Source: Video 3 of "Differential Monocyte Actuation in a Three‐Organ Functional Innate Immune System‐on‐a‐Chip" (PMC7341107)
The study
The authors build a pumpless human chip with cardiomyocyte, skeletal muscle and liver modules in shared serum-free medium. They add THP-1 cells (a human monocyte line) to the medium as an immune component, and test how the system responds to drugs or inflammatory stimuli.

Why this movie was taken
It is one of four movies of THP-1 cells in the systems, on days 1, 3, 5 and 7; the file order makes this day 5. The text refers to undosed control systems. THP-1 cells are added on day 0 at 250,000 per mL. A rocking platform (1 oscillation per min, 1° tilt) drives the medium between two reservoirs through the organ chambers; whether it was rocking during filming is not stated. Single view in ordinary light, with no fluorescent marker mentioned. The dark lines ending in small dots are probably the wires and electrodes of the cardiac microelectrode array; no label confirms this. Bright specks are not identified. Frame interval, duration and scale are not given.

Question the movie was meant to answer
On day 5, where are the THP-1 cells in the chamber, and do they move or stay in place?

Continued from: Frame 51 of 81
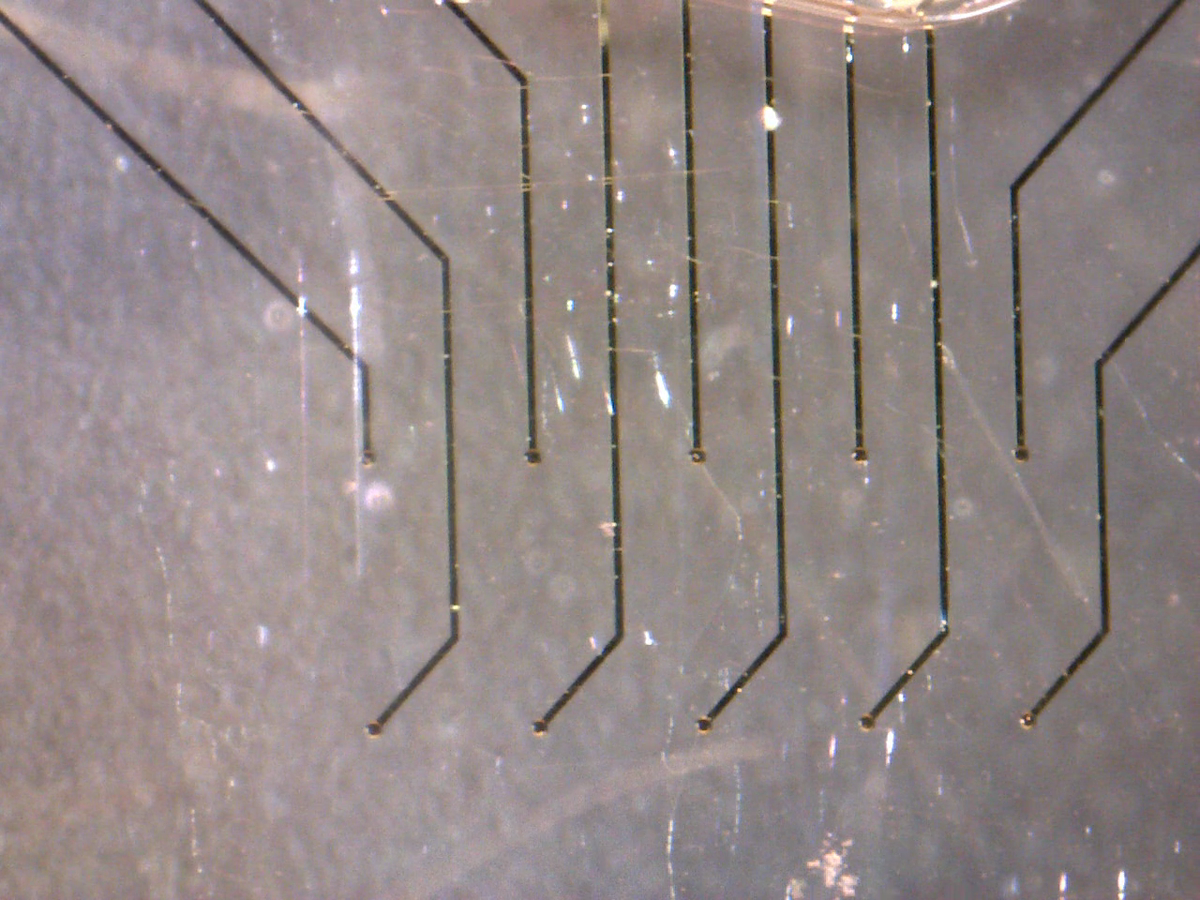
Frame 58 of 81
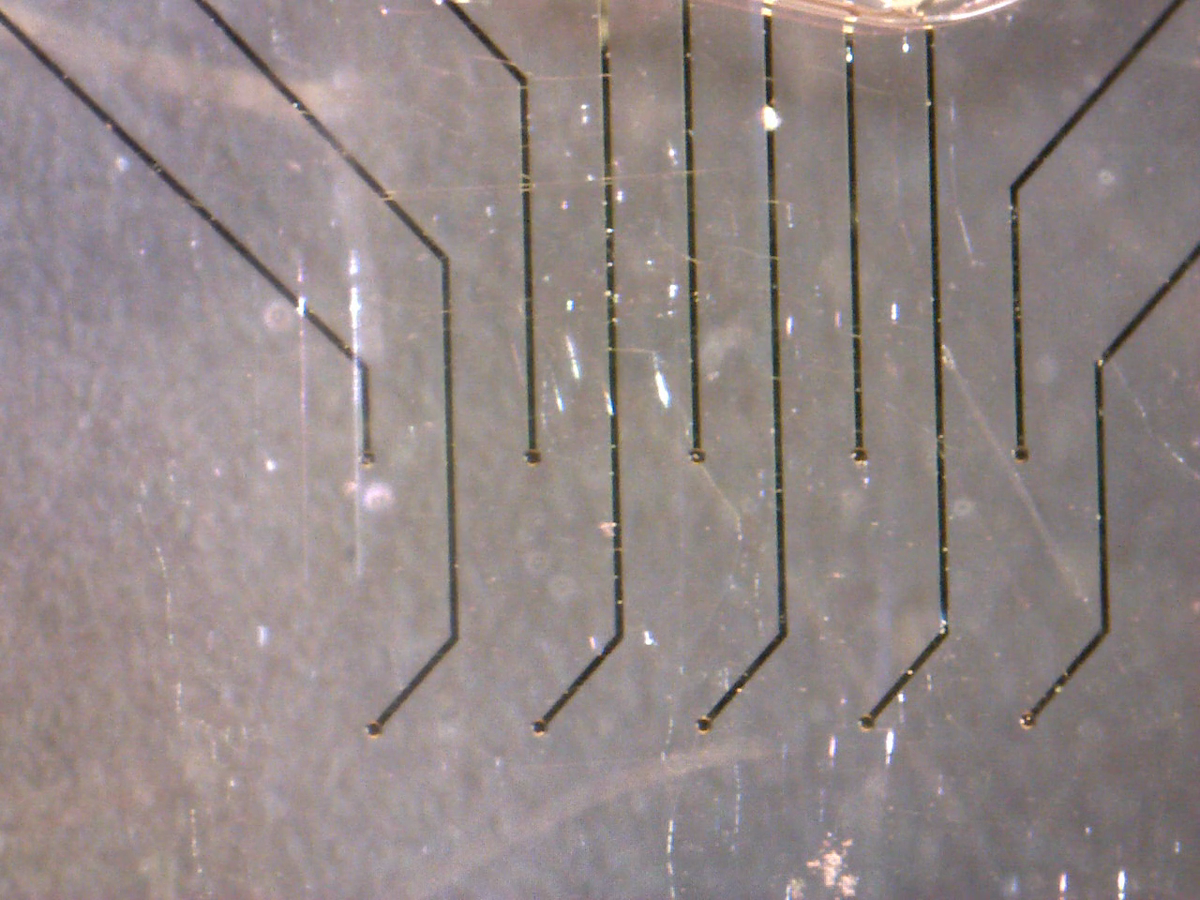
The flow keeps carrying material over the electrodes, more slowly than at the start, so each crossing lasts longer. On the long lead beside the outermost one, the bright point slides off the far edge within three frames and continues as a faint speck into the next gap. At the far end of the array, the point above the lower bend does the same: it leaves the metal, dims and drifts on. Both are probably single THP-1 cells, and neither is held; their disappearance is a loss of contrast, not of the cell.

As those points leave, another becomes bright at the upper bend of the outermost long lead. It had approached through the gap before the lead, and by the end it has edged partway across the metal in the drift direction, so it is crossing slowly rather than settled. The point midway along that lead and the lower clump stay fixed. The chamber therefore still holds a mixture of passing and retained objects, with no resolved spreading to suggest macrophage-like change.

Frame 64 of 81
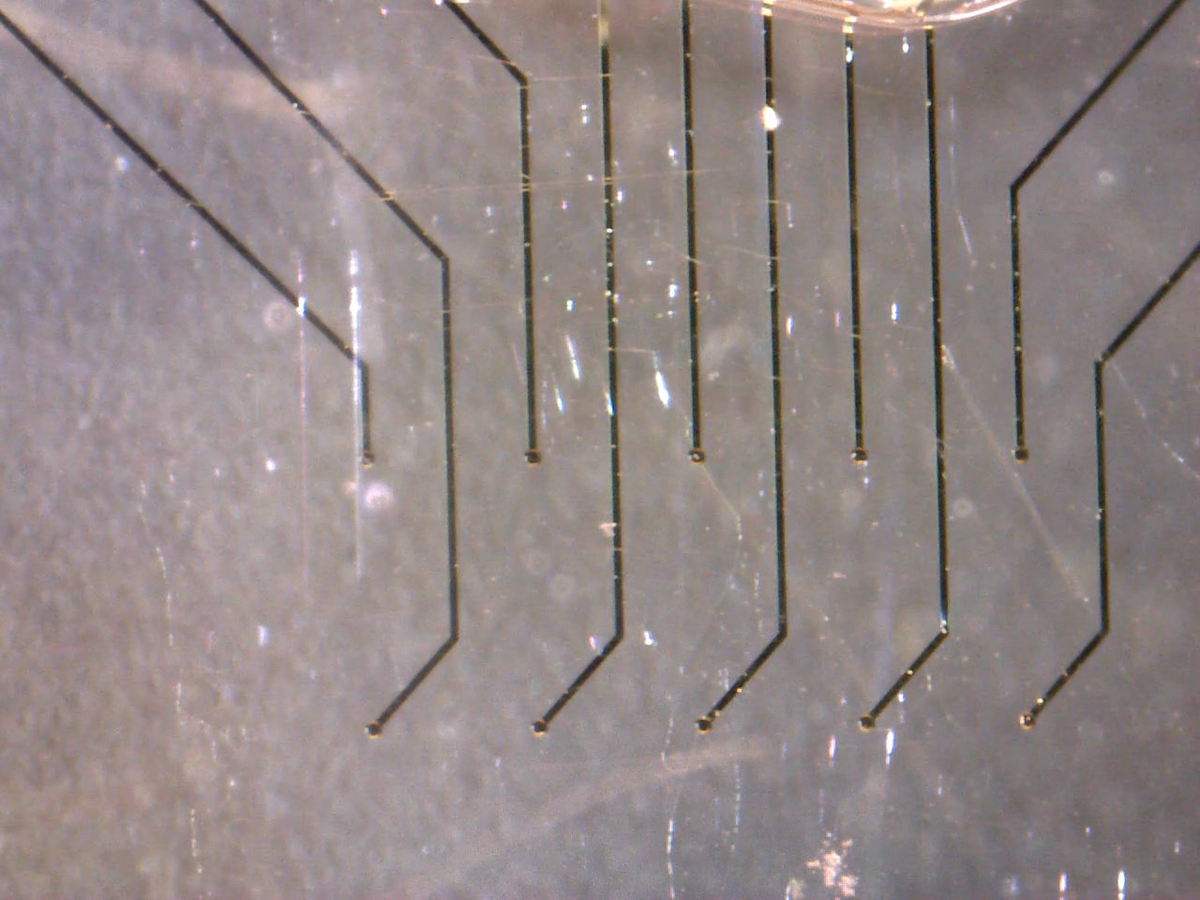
The flow carries away the bright point at the upper bend of the outermost long lead. It moves across the metal in even small steps, reaches the far edge and dims there, as earlier passers did. Its pace matches that of most small objects now, so its slow crossing reflects weaker flow rather than a temporary attachment. A second, fainter point follows it onto the same bend, which shows how successive arrivals at one place can look like a single cell that stays. Both are probably single THP-1 cells.

The point midway along that lead, one near the lower bend of the neighbouring long lead and the lower clump stay in place, so the same weak flow still leaves the retained fraction behind. Other small points are crossing leads elsewhere in the array in the same direction. There is no reversal, resolved spreading or growing accumulation on the electrodes, so nothing here suggests a shift toward adhesion within the filmed period.

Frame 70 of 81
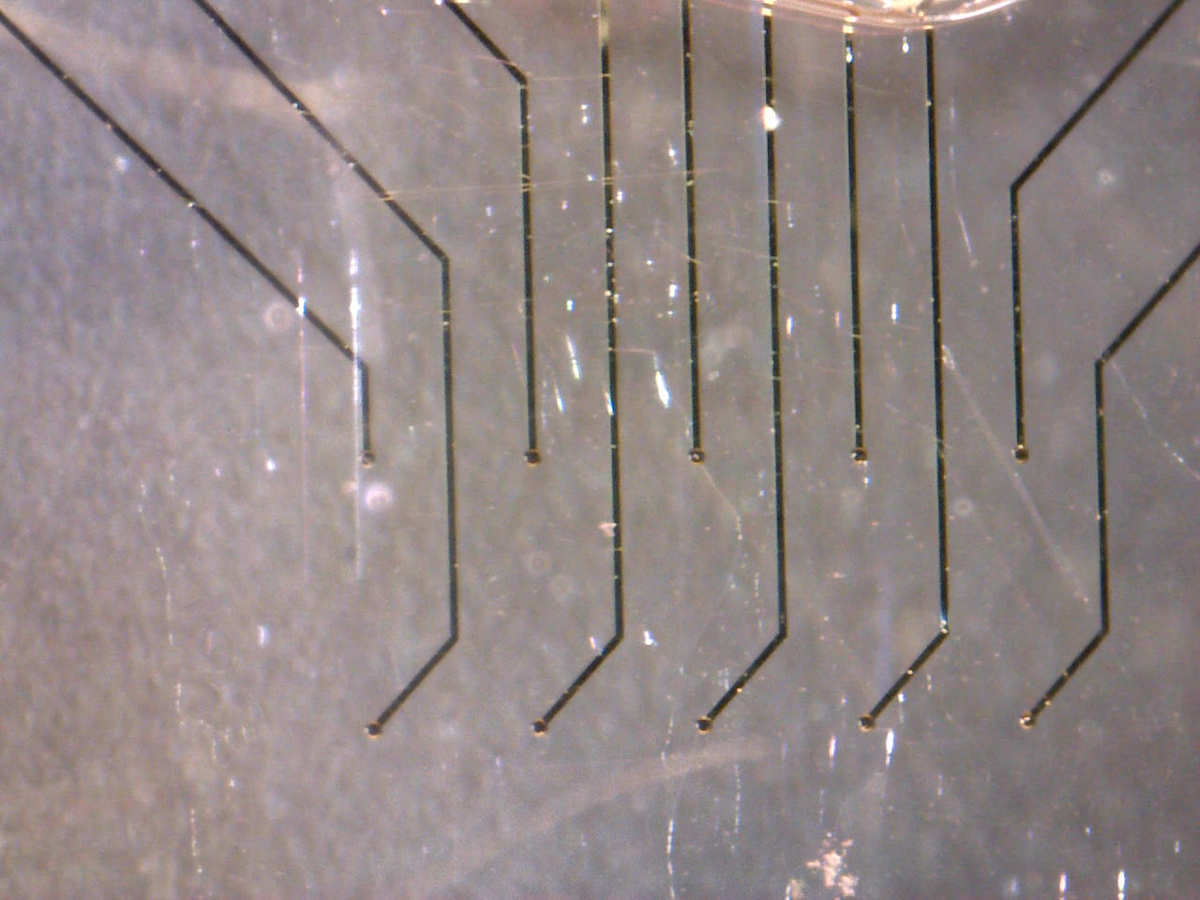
Transport over the electrodes continues without reversal, but slowly: most small objects now cover about half the distance per frame that they did at the start. Probable THP-1 cells can be followed across leads in several places. One crosses the slanted end of the outermost long lead, having passed the same segment of the neighbouring lead around frame 8. Others cross a long lead in the middle of the array and the short lead beside the outermost one. The faint point left at the outermost lead's upper bend is itself moving across the metal, so it is a second passer rather than the first one at rest.

The point midway along that lead, one at the lower bend of the neighbouring long lead and the lower clump hold position throughout. Slow crossings are easy to mistake for retention over a few frames, so only objects that never move count as stationary. These show no resolvable spreading, crawling or recruitment of neighbours. Their stillness fits settled cells or surface marks as well as adherent monocytes, and adds no evidence of activation.

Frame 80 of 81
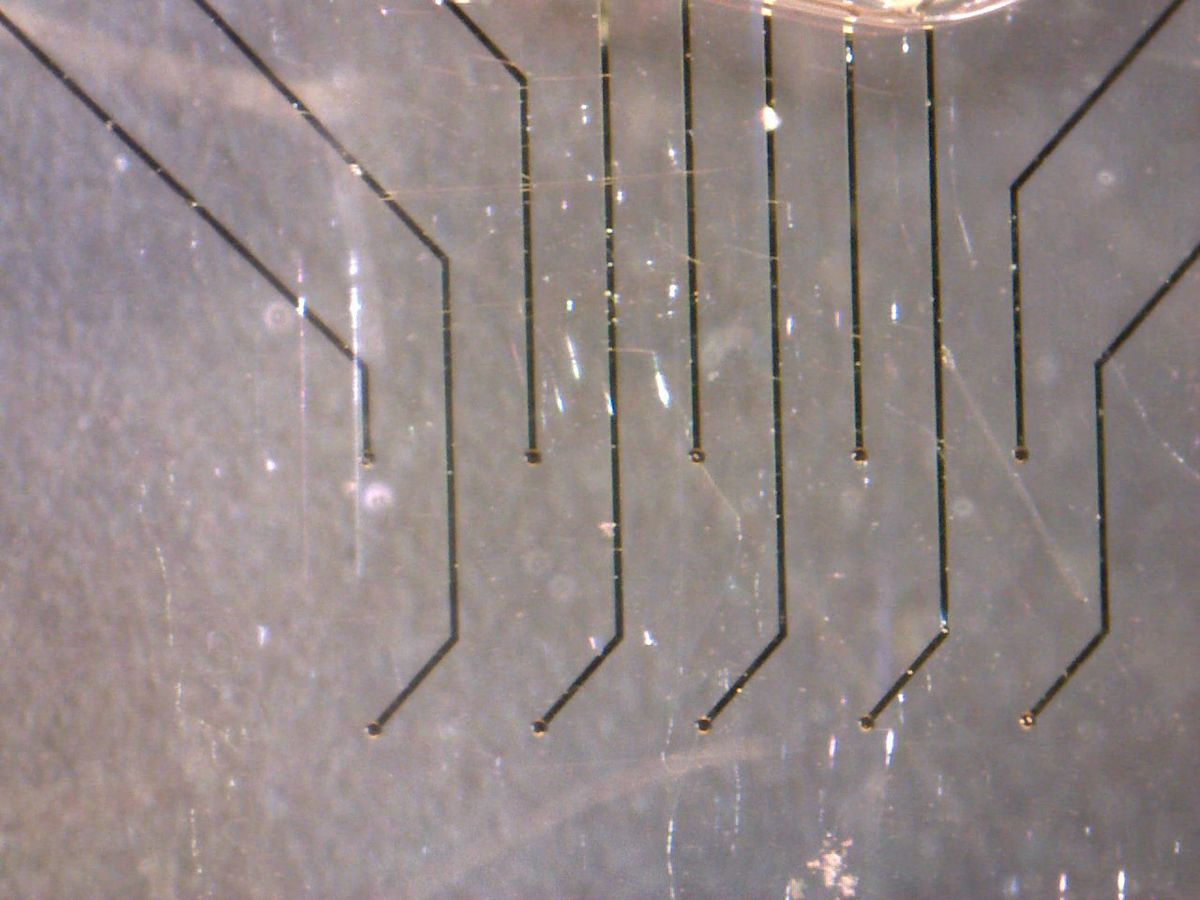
The flow still brings suspended objects over the electrodes, at about half its starting speed and in the same direction. By the end, a bright point stands out on the slanted part of a long lead at the far end of the array. It is the large particle that crossed the lead before it around frame 25, and a smaller object passes the metal just ahead of it. Another point shows on the short lead beside the outermost one. That one, probably a single THP-1 cell, crossed the neighbouring long lead around frame 38, so neither arrival is a fixed mark that brightened.

The point midway along the outermost lead, one near the neighbouring lead's lower bend and the lower clump remain fixed. The day-5 chamber thus holds a drifting fraction alongside a stationary one, with no resolved crawling, spreading or build-up on the electrodes. The drifting objects fit monocytes still in suspension, but without a marker neither their identity nor the adhesion or activation state of the stationary ones can be settled.

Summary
The chip links cardiomyocytes, skeletal muscle and liver cells through shared serum-free medium, with THP-1 monocytes added as a circulating immune component. Whether a monocyte travels depends on whether it stays suspended, settles or adheres. On day 5, in what is probably the cardiac chamber, flow carries loose material sideways across the whole electrode array without reversing, and weakens to about half its starting speed. Times are frame numbers, as the interval is unknown; about every fifth picture is a repeat, so apparent brief pauses are not real.

A large particle, a THP-1 aggregate or debris, crosses one lead by frame 11, lies over the outermost long lead at frame 35 and is well clear of it by frame 39. A second crosses leads at the far end around frames 25 and 80. Smaller points, probably single THP-1 cells, cross leads throughout. As the flow weakens, each crossing lasts longer (51–80). Other points, a smaller pale particle and the lower clump never move. No crawling, spreading or accumulation is resolved.

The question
The movie answers this largely for movement and partly for location. Small objects that are probably THP-1 cells lie all over the array, between the leads as well as on them, and roughly a hundred can be followed at a time. Virtually all of them drift in one direction. One crosses three leads in turn (frames 11, 30 and 51) and another does the same (14, 38 and 79), so the electrodes do not catch them. Smooth, shared motion that slows everywhere together fits suspended cells carried by medium rather than crawling. Other points hold position from frame 1 to frame 80, but they could be settled cells, adherent cells or surface marks. Without a marker, identity is inferred, so the fraction of THP-1 cells that stay in place cannot be given.

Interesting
1. The drift slows through the clip but does not reverse. In the study's day-1 and day-3 movies, a similar drift reverses about every 300 frames. The day-5 clip is therefore probably the weakening part of one tilt, if the frame rate was the same, and its single direction need not mean one-way circulation. Confidence in the slowing is high, in its cause moderate. Filming several full tilts with the platform angle recorded would test this.

2. Objects travel at very different speeds, the large particles several times faster than most small points. Height above the floor could explain this, with slow cells rolling near it. The large particles could be monocyte clusters or material shed from a tissue module. Confidence in the transport is high, in height and identity low. Labelled THP-1 cells and inert beads at known focal height, with CD45 and viability staining of sampled medium, would separate these.

3. Stationary points gain no visible neighbours despite passing material. This weakly suggests little recruitment in this chip, but the record may be too short and fixed marks may mislead. Comparing labelled THP-1 cells with cell-free and LPS/IFN-γ-treated chips, with a wash and CD11b staining, would test adhesion and activation.

